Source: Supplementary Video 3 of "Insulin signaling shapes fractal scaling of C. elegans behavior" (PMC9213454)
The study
The authors culture single worms in a microfluidic device for 3 days, film their swimming, and analyse the timing of active and inactive states in wild type and insulin-signalling mutants, with or without nutrients.

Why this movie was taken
It shows the raw behaviour of fed daf-16 (mu86) mutants, which carry a mutation in the forkhead transcription factor gene downstream of the insulin-like receptor. Worms loaded as young adults, one per chamber, 50 numbered chambers, perfused with E. coli, 25 °C, blue-light-cut illumination. Upper panel: grey image; green marks pixels where an animal moved since the previous frame (computed, not fluorescence). Red box: animal 23. Lower panel: animal 23's activity (green line, number of green pixels) against time in seconds; vertical dashed line, current frame; blue line, high for active and low for inactive (stated threshold 12 pixels/frame). Recorded at 20 frames per second; printed clock runs from 0 to 59 s of day 1. No scale bar.

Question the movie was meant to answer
How do fed daf-16 animals move and hold their posture over time in the chambers?

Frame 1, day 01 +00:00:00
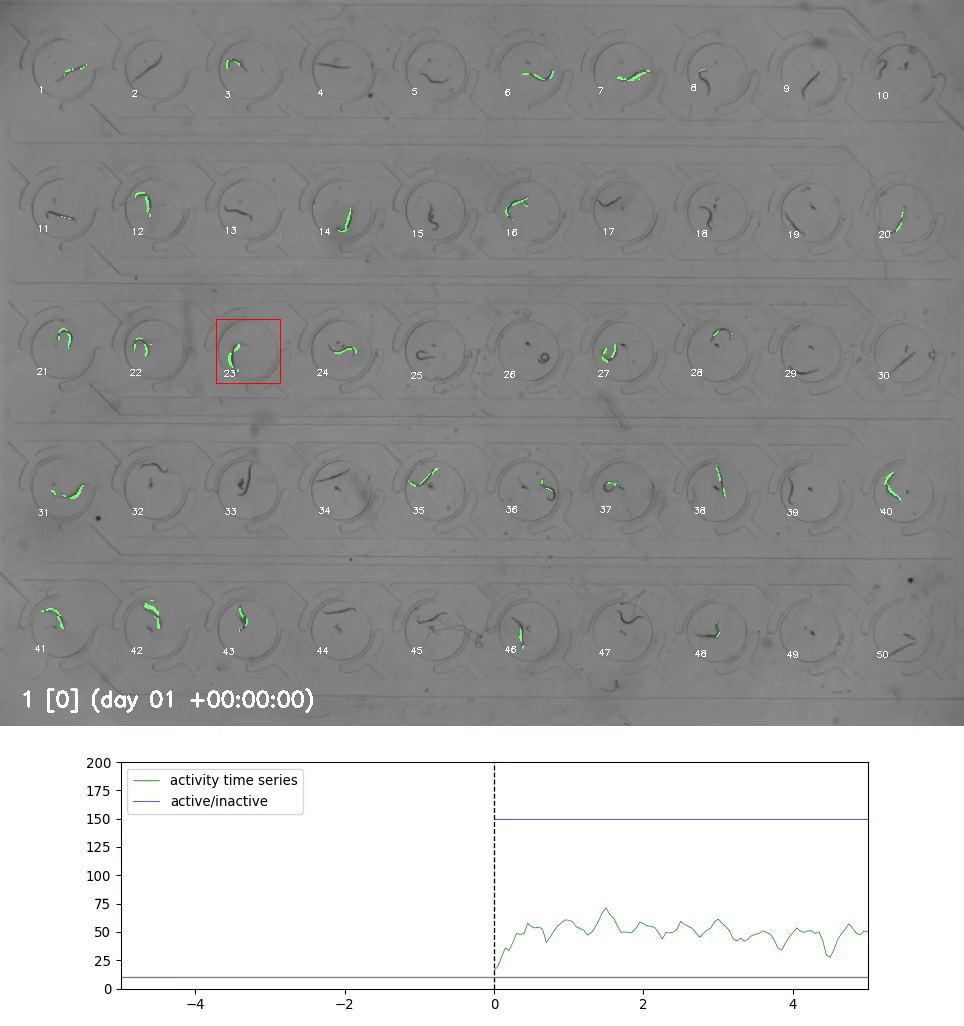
Chambers hold single young adult *C. elegans* swimming in liquid with bacteria as food; only chamber 49 shows no worm. In worms generally, excitatory and inhibitory motor neurons contract dorsal and ventral body-wall muscle in opposition, sending bends along the body, while upstream circuits switch the animal between active bouts and quiescence. Food and insulin signalling influence that switching. When the insulin-like receptor DAF-2 is active, its kinase cascade keeps DAF-16/FOXO largely out of the nucleus; when signalling falls, DAF-16 enters and changes gene expression. These mutants lack normal DAF-16 function, so the experiment asks how fed worms time activity and rest without that output.

The population is already in mixed states: 27 of the 50 chambers carry motion marks, several along much of the body, as in 7, 40 and 42, consistent with whole-body bending. Others, unmarked, hold nearly straight (4, 34), curved (5) or tightly curled (25, 26) postures. One 50-ms interval cannot separate true quiescence from a brief pause between strokes.

Animal 23 is bent into a C and classed as active, with marks along its body. Its neuromuscular system can therefore drive movement without normal DAF-16.

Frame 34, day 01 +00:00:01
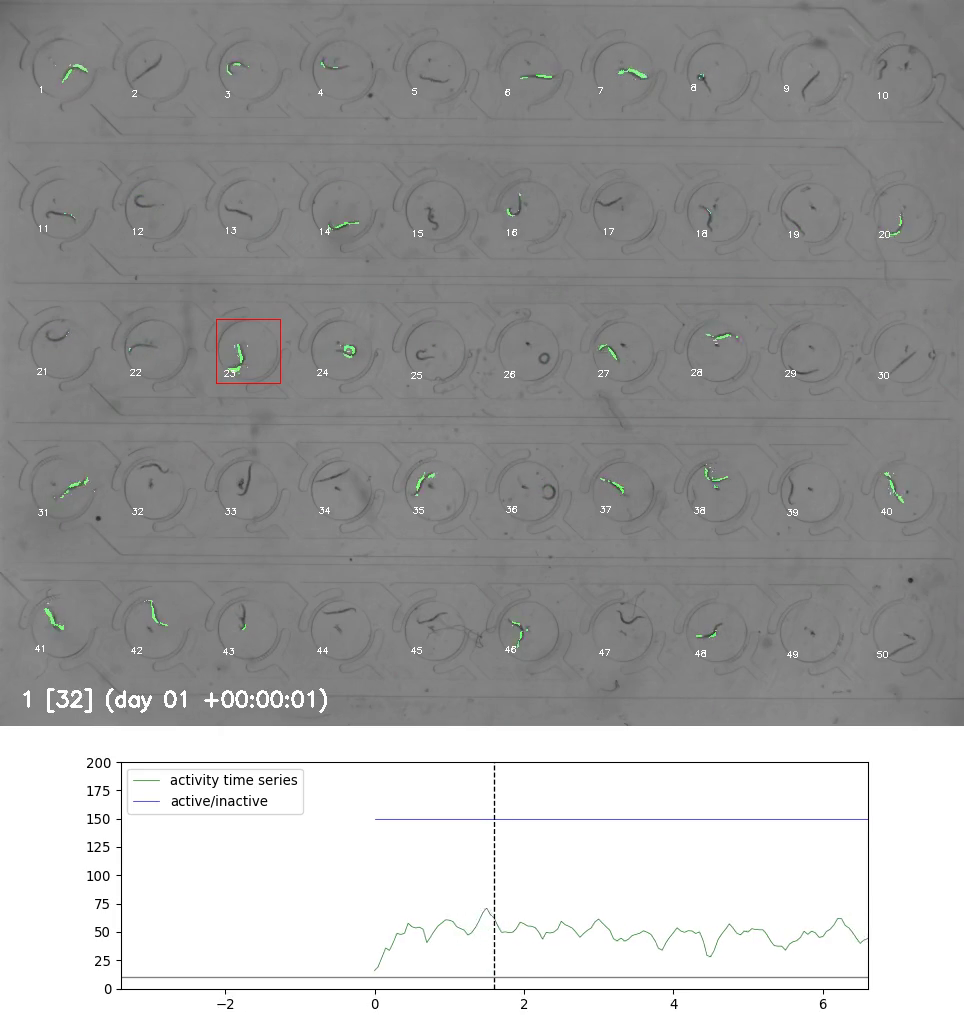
Animal 23 stays in one swimming bout: its body bows one way, straightens, bows the other and returns about every 0.5 s, so about three full strokes fit into 1.6 s. The motor circuit is therefore alternating dorsal and ventral contraction near 2 Hz, and activity peaks near 70 pixels around 1.5 s without approaching the threshold. The roughly half-second ripples in its activity match the full stroke cycle, supporting the earlier reading.

Other animals change posture differently. Animal 24 curls from a shallow wave into a tight coil, pauses there for about 0.4 s and moves again while still coiled, whereas 36 bends into a ring and is unmarked at the end. Muscle on one side probably stays contracted along the body instead of alternating, though whether this leads to rest or is a turn is unclear.

Animal 4, straight and still before, now bends at one end, whereas 21, moving moments earlier, holds a curve. Such stops could be stroke reversals or brief pauses. Animals such as 2, 9, 25, 33 and 34 barely change posture across several stroke times, making sustained inactivity more likely.

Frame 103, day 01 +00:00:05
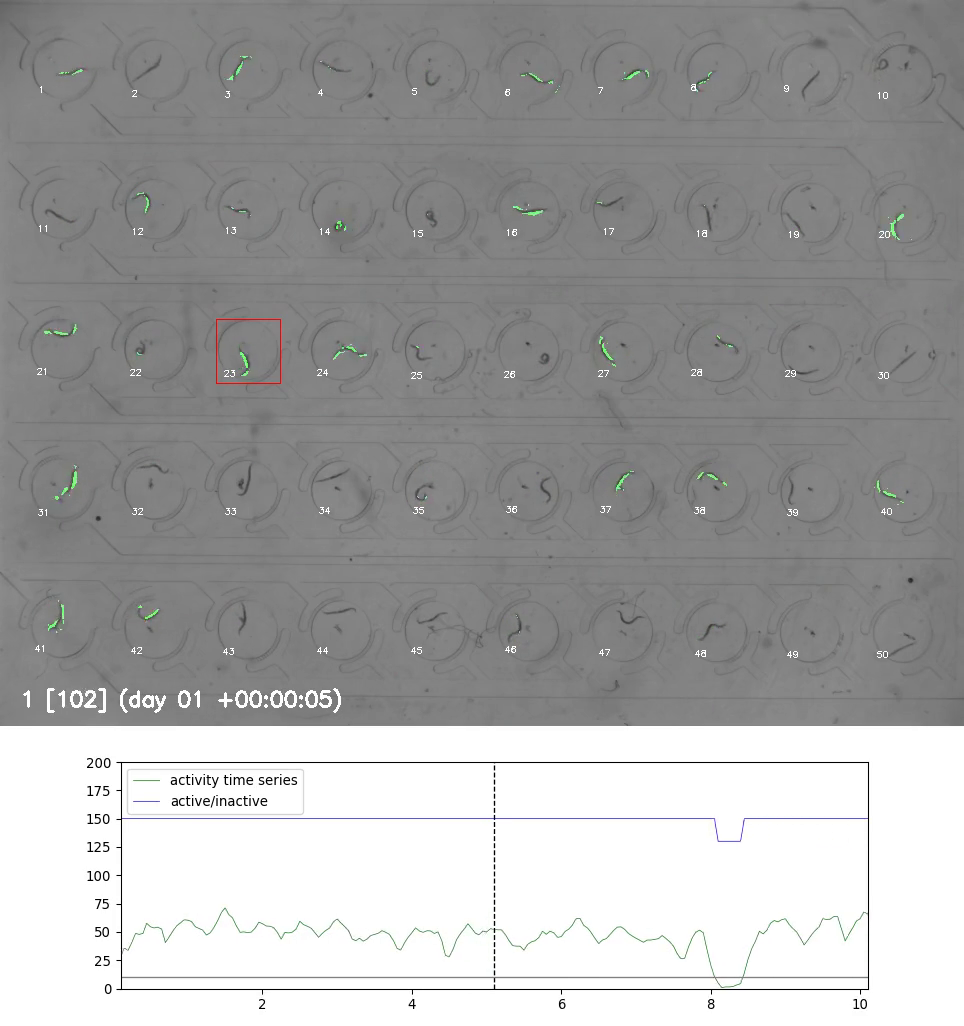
Animal 23's motor circuit sustains the same swimming bout through 5.1 s: activity dips to about 30 pixels near 4.5 s and recovers at once, so the stroke probably weakens or slows without stopping.

Curling proves reversible. Animal 24 opens its coil and later moves as an extended wave, and 36 opens its ring into an S but is unmarked now. Conversely, 14, 22 and 35 go from extended to curled. Animal 14 stops as it curls near 2.7 s, tightens further with almost no marked motion, stays coiled for about 2.4 s and is only now moving again inside the coil; 22 likewise winds into a coil and lies nearly still there from about 3.3 s. In these two, swimming ends before the bend is complete, so muscle on one side probably keeps shortening after rhythmic drive has ceased. Animal 24, which moved while coiled, shows that tight bending alone does not define rest.

Animals 12 and 21 become active while 46 and 48 fall still, so individuals switch independently. Animals 2, 9, 33 and 34 still hold their postures, straight or curved, strengthening the case for sustained inactivity; 25 shifts its bend, weakening its earlier inclusion.

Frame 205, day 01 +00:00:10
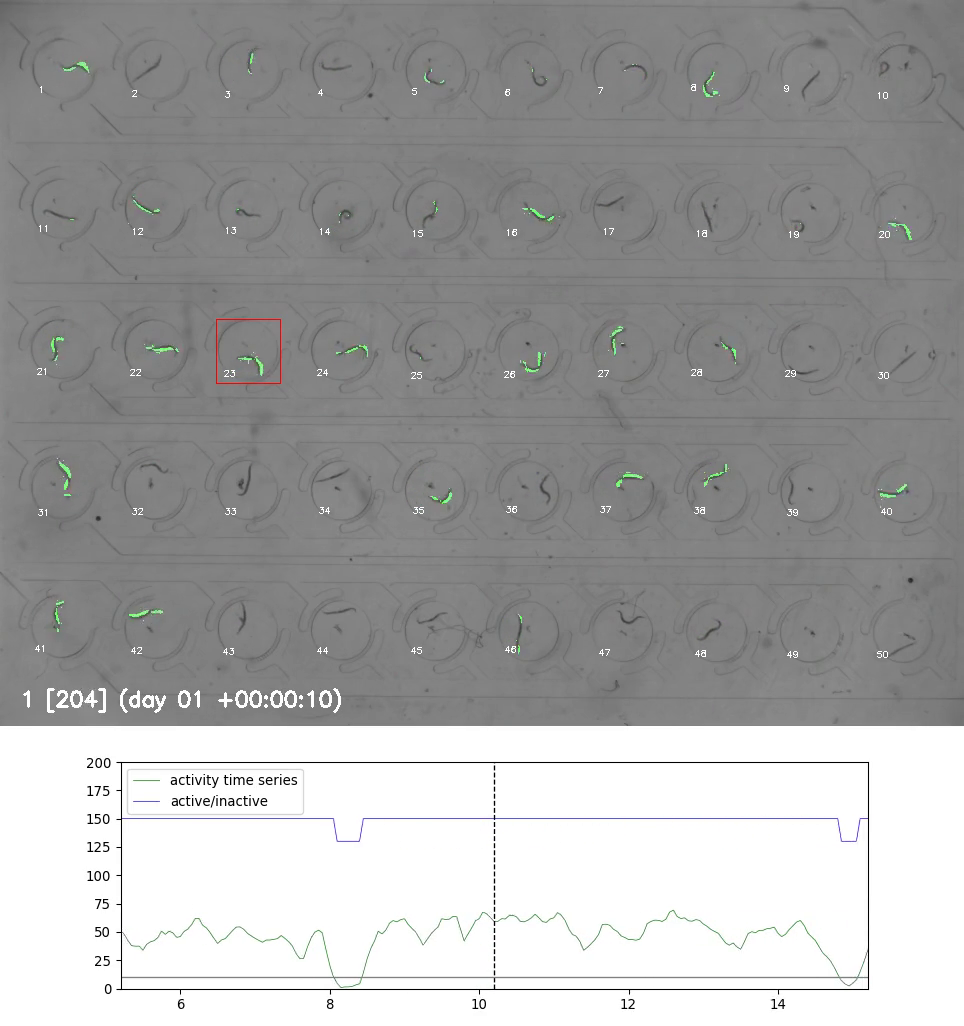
Animal 23's motor circuit stops and restarts abruptly: activity falls from about 50 pixels to near zero in roughly 0.3 s near 8.1 s, stays there about 0.4 s with the body in an open C, and climbs back within half a second. It then runs slightly higher, around 60, which argues against exhaustion. Sub-second motionless pauses in a bent posture within series of beats have been called posing in *C. elegans* [PMC7478975], and this stop fits that description; probably upstream neurons briefly withdraw drive.

Animal 26, coiled at 0 and 5 s, leaves its coil over about 1.5 s and swims; 22 and 35 also open, so coiling can precede activity. Animal 5 only shifts between bends in short, weak movements. Conversely, 6 and 19 curl up and are now unmarked, and 14 coils again and lies still from about 8.6 to 9.9 s. Animal 46 resumes shallow bending, so its earlier stillness was temporary.

Animals 2, 9, 33 and 34 still hold their postures, now for about 10 s, and 36 keeps its S, suggesting inactivity without one obligatory resting shape. Animal 48 bends further slowly, with almost no marked motion, so muscle tone can change during inactivity.

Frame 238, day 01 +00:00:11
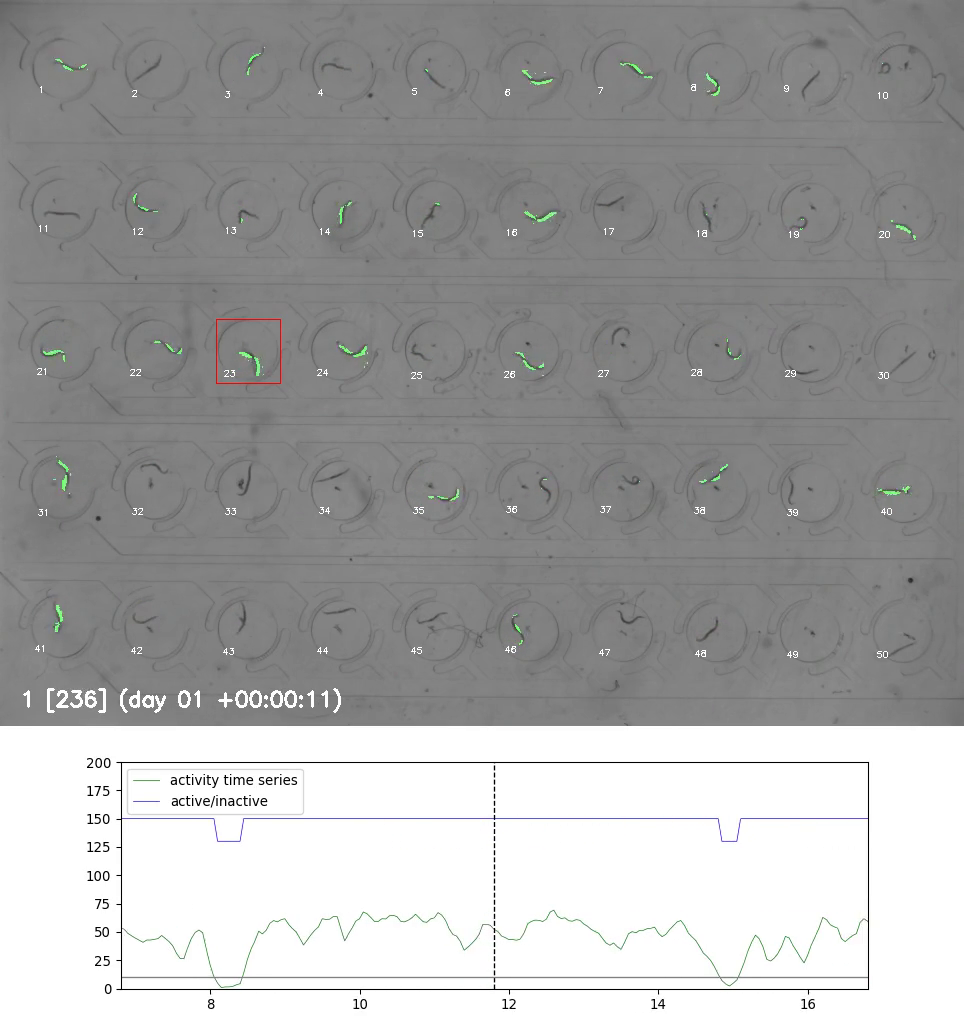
Animals keep switching state in both directions, within a few strokes and independently of neighbours. Animals 7 and 14 are moving again by about 10.5 s and 6 by about 10.8 s; 6 and 14 leave tight hooks for extended, bending bodies, so their motor circuits released one-sided contraction and resumed swimming. Conversely, 37 stops within about 0.3 s near 11.0 s in an open hook, and the hook then winds into a coil over roughly 0.8 s with almost no marked motion. Muscle tone thus outlasts rhythmic drive and slowly deepens the bend. Activating the sleep and stop neuron RIS in other worms freezes posture in a similar way, with muscle tone kept while motor-neuron oscillation ceases [PMC6736843]; whether RIS acts here is not shown. Animals 27 and 42 moved until the last few frames; their curved stillness could be only a stroke reversal.

Animal 23 keeps bending, with activity dipping to about 35 near 11.4 s and recovering.

Animals 2, 9, 33 and 34 still hold their postures, extending their inactivity to nearly 12 s.

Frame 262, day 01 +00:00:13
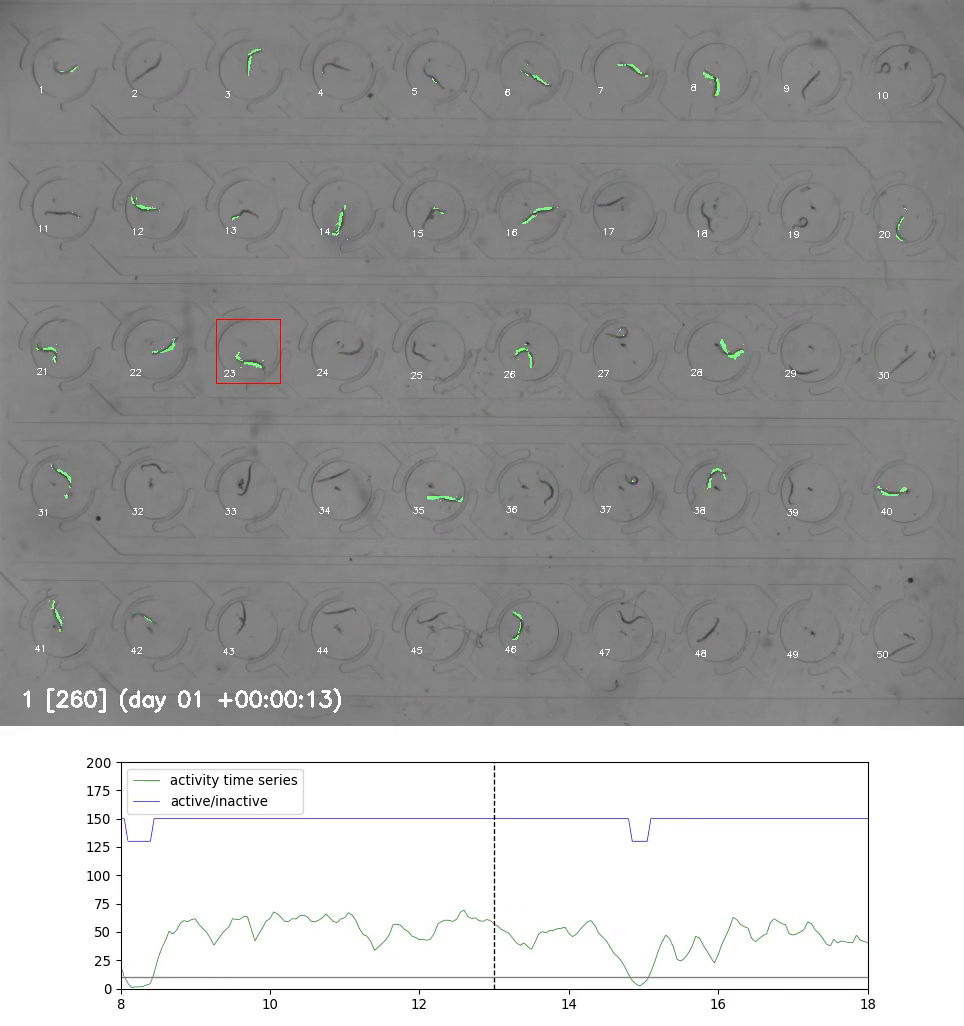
Animal 23's motor circuit completes recognizable swimming cycles: an arched body swings through an L shape and back to a similar arch between about 11.8 and 12.6 s, then repeats the sequence in about 0.5 s. Stroke period therefore varies between beats. Activity stays around 45–70 pixels, so dorsal and ventral muscle keep alternating without rest.

Animals 27 and 42 resume moving, so their recent stillness was brief. Their outcomes then differ: 27 folds into a hook and is unmarked at the end, whereas 42 still bends locally. Animal 24 swims until the last few frames and now holds a curve, perhaps at another short pause. Animal 36 moves weakly and changes from an S to a C after holding the S for about 8 s, so its long stillness was a pause and not a fixed state.

Animals 13 and 15 move intermittently, mainly near one end, probably because only some body segments are driven; 28 swims with extensive bending. Animals 2, 9, 33 and 34 still hold their postures, now for about 13 s.

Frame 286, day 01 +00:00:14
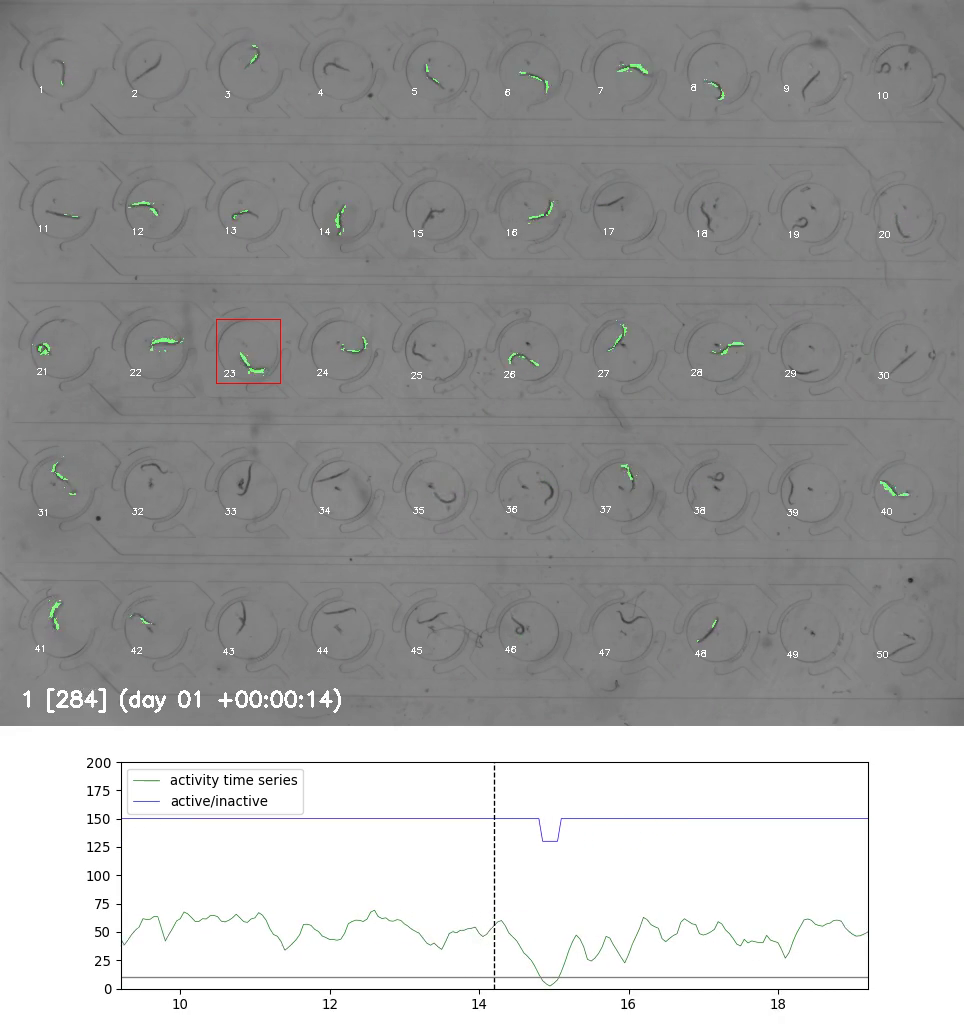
Swimming animals are ending bouts by bending to one side, while others leave held bends and restart. Animals 38 and 46 tighten from moving arcs into coils as their motion marks shrink, and 35 goes from whole-body strokes to an unmarked C between about 13.6 and 14.0 s. Probably dorsal-ventral alternation stops while muscle on one side stays contracted. Animal 21 still moves after coiling, so the coil itself is not the stop.

Restarts reverse this. Animal 37 held its coil for about 2 s, then moves while coiled, opens through a C and swims extended within roughly 0.8 s; 27 uncoils faster, so its stop was brief. Animal 24 recovers full-body bending by about 13.4 s. Animal 26 nearly stops while straight, then resumes, showing that bending is not required for a pause.

Animal 23 keeps swimming, recovering from a dip near 13.5 s; activity near 55 gives no warning of the stop 0.7 s ahead. Animals 2, 9, 33 and 34 remain still.

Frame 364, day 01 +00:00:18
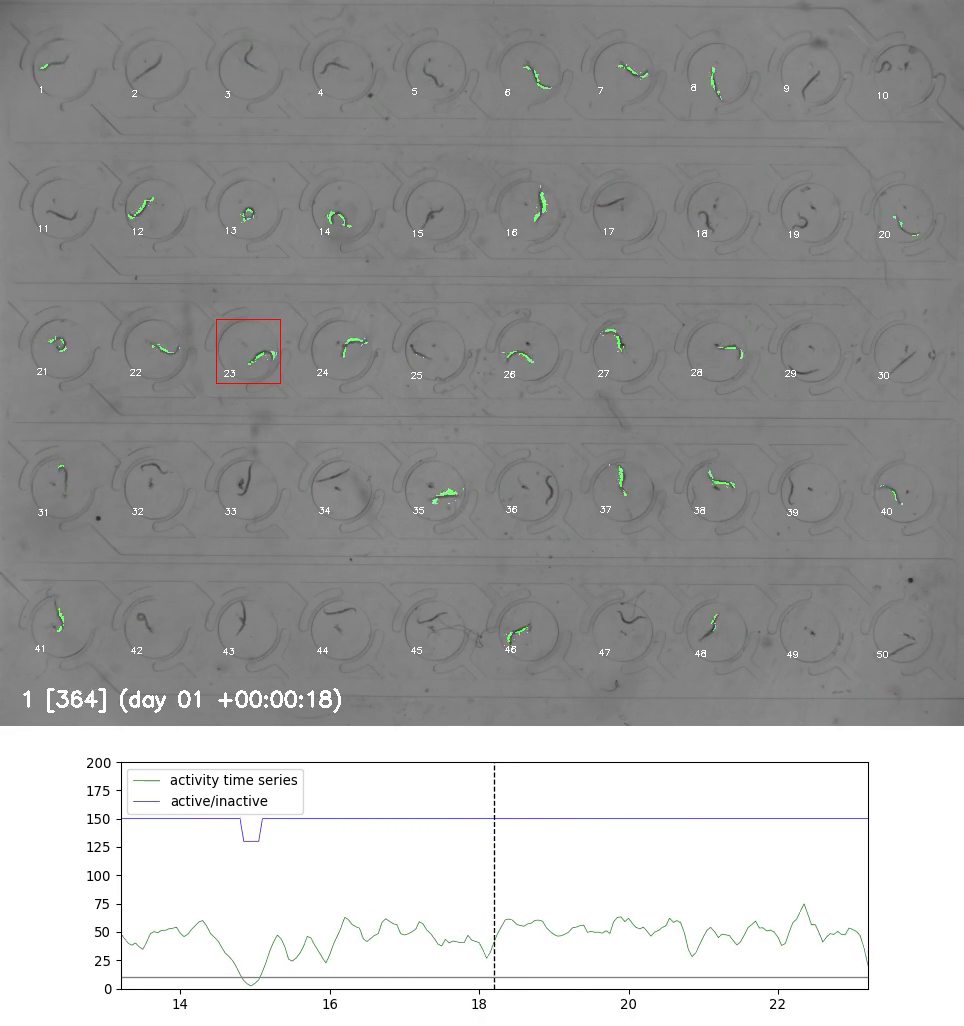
Animal 23's motor circuit completes another brief stop without coiling: its activity declines over about 0.6 s, and near 14.9 s the body holds a shallow curve with almost no motion marks. Activity then returns in pulses of about 45 pixels roughly 0.4 s apart, close to the stroke rhythm, before reaching about 60 by 16.2 s. Rhythmic drive probably resumes before bending regains its full extent.

Animal 46 takes longer to leave its coil: it is still from about 13.7 to 14.9 s, moves while curled from 15.0 s, opens through a U, and swims extended by 17.5 s. Animal 38 also uncoils, and 35 leaves its C for extensive bending. Muscle alternation probably has to overcome sustained one-sided contraction. Animal 42 does the reverse: it stops in an arch near 16.2 s, and one end then curls into a loop by about 17 s with almost no marked motion. The bend therefore deepens after swimming ends, as in 37.

Animal 20 keeps swimming through the interval with only short dips, while 3 and 5 become still. Animals 2, 9, 33 and 34 keep their postures, now for about 18 s.

